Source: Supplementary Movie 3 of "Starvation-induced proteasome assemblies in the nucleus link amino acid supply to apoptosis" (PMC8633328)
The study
The authors deprive cultured mammalian cells of nutrients by replacing the medium with HBSS, a salt solution with glucose but no amino acids or serum. They follow where the proteasome, the cell's main protein-degrading machine, is located and how it behaves.

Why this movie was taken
It is part of the basic description of proteasome dynamics in living starved cells. The cells are IMR90 primary human fetal lung fibroblasts stably expressing PSMB4-GFP, a subunit of the proteasome's catalytic particle (green). Bright green spots are local concentrations of PSMB4-GFP in the nucleus. The film is a small, enlarged crop from Supplementary Movie 1, in which cells had been in HBSS for 1 h 30 min before imaging began. It is a single fluorescence panel, 10 frames, taken on a widefield microscope with a 63x objective; z-series are shown as maximum projections. The methods give one image every 5 min for live imaging; the crop's start time is not stated, and no clock or scale bar is visible in the frames provided.

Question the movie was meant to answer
How do individual PSMB4-GFP spots behave over time, in position, number, size and brightness, and in relation to their neighbours?

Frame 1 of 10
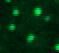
The nucleus of this starved fibroblast holds its proteasomes in two populations: discrete foci and a dilute pool between them. PSMB4 is a β-subunit of the 20S catalytic core, which usually pairs with 19S regulatory particles that recognise, unfold and feed in ubiquitinated proteins. In well-fed cultured cells, proteasomes are generally spread through nucleoplasm and cytoplasm and diffuse freely. HBSS removes amino acids and serum, so protein breakdown becomes an important internal source of amino acids, and the proteasome's location may change with that demand.

Starvation has already lasted about 3 h: Movie 1, from which this crop comes, reads about 1 h 31 min here, after 1 h 30 min of HBSS. At the start of that movie this nucleus was almost diffuse, so the foci are a response built up in between. About seven are visible, two cut by the crop edge, separated by weak nucleoplasmic signal. They differ in PSMB4-GFP content: one is strongly bright, while its nearest neighbour is faint, either because it holds fewer proteasomes or because it lies partly out of focus. The foci are near the resolution limit, so their apparent shapes say little, and the maximum projection hides separation in depth.

In other work, proteasome foci induced by hyperosmotic stress recovered after bleaching like liquid droplets and contained K48-linked ubiquitin chains (PMC8467775). If these are similar, foci that meet should merge and round up; solid aggregates would more likely stick without relaxing. The coming frames test this.

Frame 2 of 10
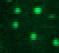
The foci keep their identity over this interval of about 3 min: all seven can still be followed, and none has fused or split. Each proteasome-rich focus therefore outlasts the interval, although individual proteasomes could still exchange with the dilute pool, which PSMB4-GFP cannot reveal without bleaching.

Much of the motion is shared. All the fully visible foci shift the same general way, and two neighbours move almost as a pair, as expected if the nucleus drifts or turns and carries them along. Spacing changes add a second component: the faint focus moves away from its bright neighbour, while the focus at the crop edge comes closer to the central one. This probably reflects local jostling by chromatin, though nuclear rotation or movement in depth could contribute.

The faint focus looks weaker, perhaps through focus or proteasome loss, but one step cannot separate these. The edge focus beyond the upper pair dims as it leaves the crop, so that is not dissolution. No pair has met, so fusion remains untested.

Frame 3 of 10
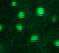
The foci persist while the nuclear interior around them shifts and probably deforms. All seven earlier foci remain, and the crop-edge focus that had dimmed returns clearly. It is now about twice as strong as the same focus appears in the uncropped Movie 1 one interval earlier, so it has also gained signal, through depth or proteasome recruitment. An eighth focus enters at the opposite side's edge from the one cut off near the central focus; it lay just outside the crop before and was carried in rather than newly assembled.

The displacement is uneven: the foci on the side where it enters move farthest, while the central focus and its edge neighbour barely shift. Two foci on the fast-moving side draw closer to each other, and one also nears the central focus. A rigid nucleus drifting or turning in plane would preserve these distances, so local chromatin movement, nuclear deformation or tilt must contribute.

The faint focus survives without clear further loss, which weakens the idea of steady dissolution. The closest pair still has a gap, so fusion remains untested.

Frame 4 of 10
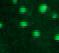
All eight foci survive the interval without fusing or splitting, and nuclear movement still carries them in one general direction, so most of the travel is probably the nucleus drifting rather than foci moving through it. The upper crop-edge focus dims partly because it is leaving the crop, but the uncropped Movie 1 shows it really weakening too, so depth or proteasome loss also contributes.

The local component has changed. The central focus, nearly still last interval, now makes one of the largest moves and closes on the focus on its other side by about 15%, while its edge neighbour travels with it and stays close. The two foci that approached each other last interval separate again by about a seventh, and the faint focus nears its bright neighbour, partly reversing their earlier separation. Such reversals argue against steady attraction between these neighbours and suit foci jostled by chromatin, with tilt or deformation of the nucleus contributing in projection.

The faint focus is no weaker, so there is still no sign of dissolution. Clear gaps separate all pairs, leaving fusion untested.

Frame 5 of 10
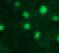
All eight foci survive, and the drift continues, but the nuclear interior moves unevenly. The two foci between the bright focus and the side where the eighth focus entered travel farthest, and the rear one gains on the front one, so the gap between them narrows by roughly a fifth. Together they also close on the central focus, while the bright focus barely shifts and its faint neighbour moves slightly away. Rigid drift alone cannot do this; regional chromatin movement or nuclear deformation probably contributes, though tilt could shorten projected distances. The closest pair remains separated by a clear gap, a little over 1 µm between centres, so nothing has fused and the approach may simply reverse, as earlier ones did.

The upper edge focus is now fully inside the crop and still weak, so its dimming is not just cropping: defocus or proteasome loss remains possible. The faint focus, by contrast, looks no weaker and perhaps stronger, so there is no general dissolution.

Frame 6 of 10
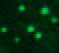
The convergence of the last interval most likely reverses instead of ending in fusion. The front focus of that pair runs ahead of the drift toward the central focus, but its PSMB4-GFP content rises by only about 6%, whereas absorbing its partner should have added roughly 80%. The rear partner is therefore probably the focus now seen higher up, which carries nearly the same signal. It would have moved almost 1 µm relative to the nucleus in 3 min, several times the typical local displacement, so this identity is likely rather than certain.

The weak edge focus is then the one unaccounted for: it may have joined this upper focus, which lies between their former positions, or faded below detection. The alternative, that the weak focus moved inward and brightened more than threefold while the rear focus vanished, needs two coincident changes.

The central focus's edge neighbour has just left the crop. A new faint focus inside the nucleus may have formed or come into focus. The front and central foci are about a quarter closer, roughly 1.1 µm apart, but still distinct.

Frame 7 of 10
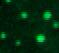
The central focus and the focus that had been closing on it have now very probably fused, the first strong evidence that these proteasome-rich bodies are liquid-like. One compact focus replaces the pair, broader than either partner and the brightest in view, and its summed PSMB4-GFP signal nearly equals that of the two together, as expected if their proteasomes were pooled. It lies close to where drift would have carried the central focus, so the partner must have closed most of a gap of about 1.1 µm within 3 min.

Dissolution or defocus of one partner would not readily explain the survivor's gain in size and signal. A tracking swap is also unlikely, because the other foci can all be followed along the general drift. Overlap in depth remains possible and should come apart in later frames. The rounded outline suggests relaxation within one interval, probably driven by surface tension, though optical blur could hide a doublet.

The upper focus keeps nearly the same signal. The new faint focus persists, so it was not momentary flicker. Another focus appears at the upper edge, carried in by the drift.

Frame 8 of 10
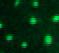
The merged focus stays a single body through another interval, which strengthens the case for true fusion: two foci merely overlapping in depth had a chance to separate as the nucleus moved, and they did not. Its total PSMB4-GFP signal holds, but its outline is now longer one way than the other by roughly a third, after looking round. That could be incomplete relaxation, a doublet stacked in depth, or blur while the nucleus moved; another large focus elsewhere in this nucleus, seen in Movie 1, is stretched at the same moment, so the shape is weak evidence either way.

The upper focus brightens, and the new faint focus strengthens clearly. Movement in depth could explain both, although recruitment from the dilute pool remains possible.

Nuclear drift is at its fastest so far, about 0.7 µm in this interval, carrying the bright focus to the crop edge and its faint neighbour out of view, so that disappearance is not evidence of fusion or dissolution. Two foci appear near the opposite and upper edges, carried in. The earlier upper-edge focus looks elongated, perhaps two touching foci, but the crop cuts it. The upper focus draws nearer to the merged one, still well separated.

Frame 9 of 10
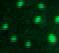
The fused proteasome body persists as one compact focus through a second interval after merging, so chance overlap in depth becomes less likely. Its PSMB4-GFP signal is essentially unchanged and its outline is rounder again, as expected of one body rather than two drifting apart, though reduced motion blur would look the same. No other focus is close enough to have added material.

All eight foci continue through this interval without a new contact. The focus at the upper edge, now inside the crop, is a single compact body, so the suggestion of two touching foci loses support.

The nucleus still carries everything in one general direction. The lower foci, including the fused body, keep nearly constant spacing, as if embedded in the same nuclear region. Higher up, one upper-edge focus closes on the focus below it by roughly a fifth while separating from its edge neighbour, probably through local chromatin movement or nuclear tilt. A clear gap remains, so this is approach, not fusion.

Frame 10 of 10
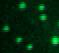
One focus now shows clear motion of its own on top of the nuclear drift. The focus below the upper-edge pair moves sideways across the shared direction, about 0.6 µm relative to the nucleus and roughly three times the typical local displacement, while its upper neighbour roughly follows the drift, so their gap narrows by about a quarter, a second successive approach. They remain separate at about 1.1 µm, and two steps cannot distinguish a chance encounter from attraction. Chromatin movement or diffusion through spaces between chromatin probably displaces it, although nuclear tilt could contribute.

Two lower foci also draw about a sixth closer, so their steady spacing last interval did not mean they were fixed relative to each other.

The fused proteasome body stays single, is round and remains the brightest in view through a third interval, further supporting true fusion over overlap. The focus above it has largely left the crop, so its fading is not dissolution. The movie ends with persistent, mobile foci and one probable merger that has stayed merged, as liquid-like condensates would; no splitting was seen, and molecular exchange is not tested here.

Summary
In this amino-acid- and serum-starved fibroblast, nuclear proteasomes are concentrated in discrete PSMB4-GFP foci above a dilute nucleoplasmic pool. The crop matches Movie 1 from about 1 h 31 min on its clock, so the cell had spent about 3 h in HBSS; the nucleus was almost diffuse when Movie 1 began, and the foci formed in between. In other work, stress-induced proteasome foci behave as liquid-like condensates containing ubiquitinated proteins (PMC8467775, hyperosmotic stress); here only the proteasome core is labelled.

By Movie 1's clock the frames are about 3 min apart and span about 27 min. From 0 to 12 min (frames 1–5), the foci persist while the nucleus carries them in one general direction, with uneven local movements altering their spacing. Two neighbours converge by 12 min, but by 15 min (frame 6) they have most likely parted again. The front one then meets the central focus, and the two very probably fuse by 18 min (frame 7). The product stays single to 27 min (frame 10), elongated at 21 min (frame 8) and round at the end, as expected if surface tension rounds a fluid droplet. Other foci enter or leave the crop, and one faint interior focus appears by 15 min, having either formed or come into focus.

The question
The movie answers partly. Individual foci last many intervals, drift with the nucleus and also move relative to neighbours, typically by about 0.2 µm per interval. Some neighbours approach and separate again; one pair very probably coalesces. In frames 6–7 two foci about 1.1 µm apart become one larger, brighter focus whose signal nearly equals their sum and that stays single through frames 8–10. An earlier merger in frames 5–6 is not supported: the supposed product gained only about 6% in signal, and the supposed lost partner is probably the upper focus. A weak edge focus is unaccounted for there and may have joined it or faded. No splitting was seen. Number therefore falls locally by merging, but entry and exit at the crop edges prevent a reliable total. Contact and relaxation fell between frames, brightness may vary with depth, and sizes approach the resolution limit, so liquid behaviour is supported, not proven.

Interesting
First, faint foci brightened without visible contact: the bright focus's faint neighbour between frames 2 and 4, and the new interior focus between frames 6 and 8. This could mean recruitment from the dilute pool, but defocus fluctuates too; low confidence. The paper's Movie 7 shows that exchange is possible: in starved HCT116 cells a bleached PSMB4-GFP focus regains roughly half its lost signal within about half a minute. Summed confocal z-stacks and FRAP in these fibroblasts would test it here.

Second, foci shift together but unevenly, suggesting nuclear drift plus deformation or chromatin movement. I am confident of the uneven motion, not its cause. Co-imaging chromatin and the nuclear envelope, then subtracting their motion, would separate these.

Third, the focus below the upper-edge pair moved across the shared drift in frames 9–10 and approached its neighbour, and probably the same focus made a jump of almost 1 µm in frames 5–6. Chromatin may limit encounters, as simulations suggest for nucleoli (PMC8613291), or the nucleus may tilt; low to moderate confidence. Tracking in three dimensions every few seconds, with chromatin compaction altered, would test whether chromatin controls encounter and fusion rates.

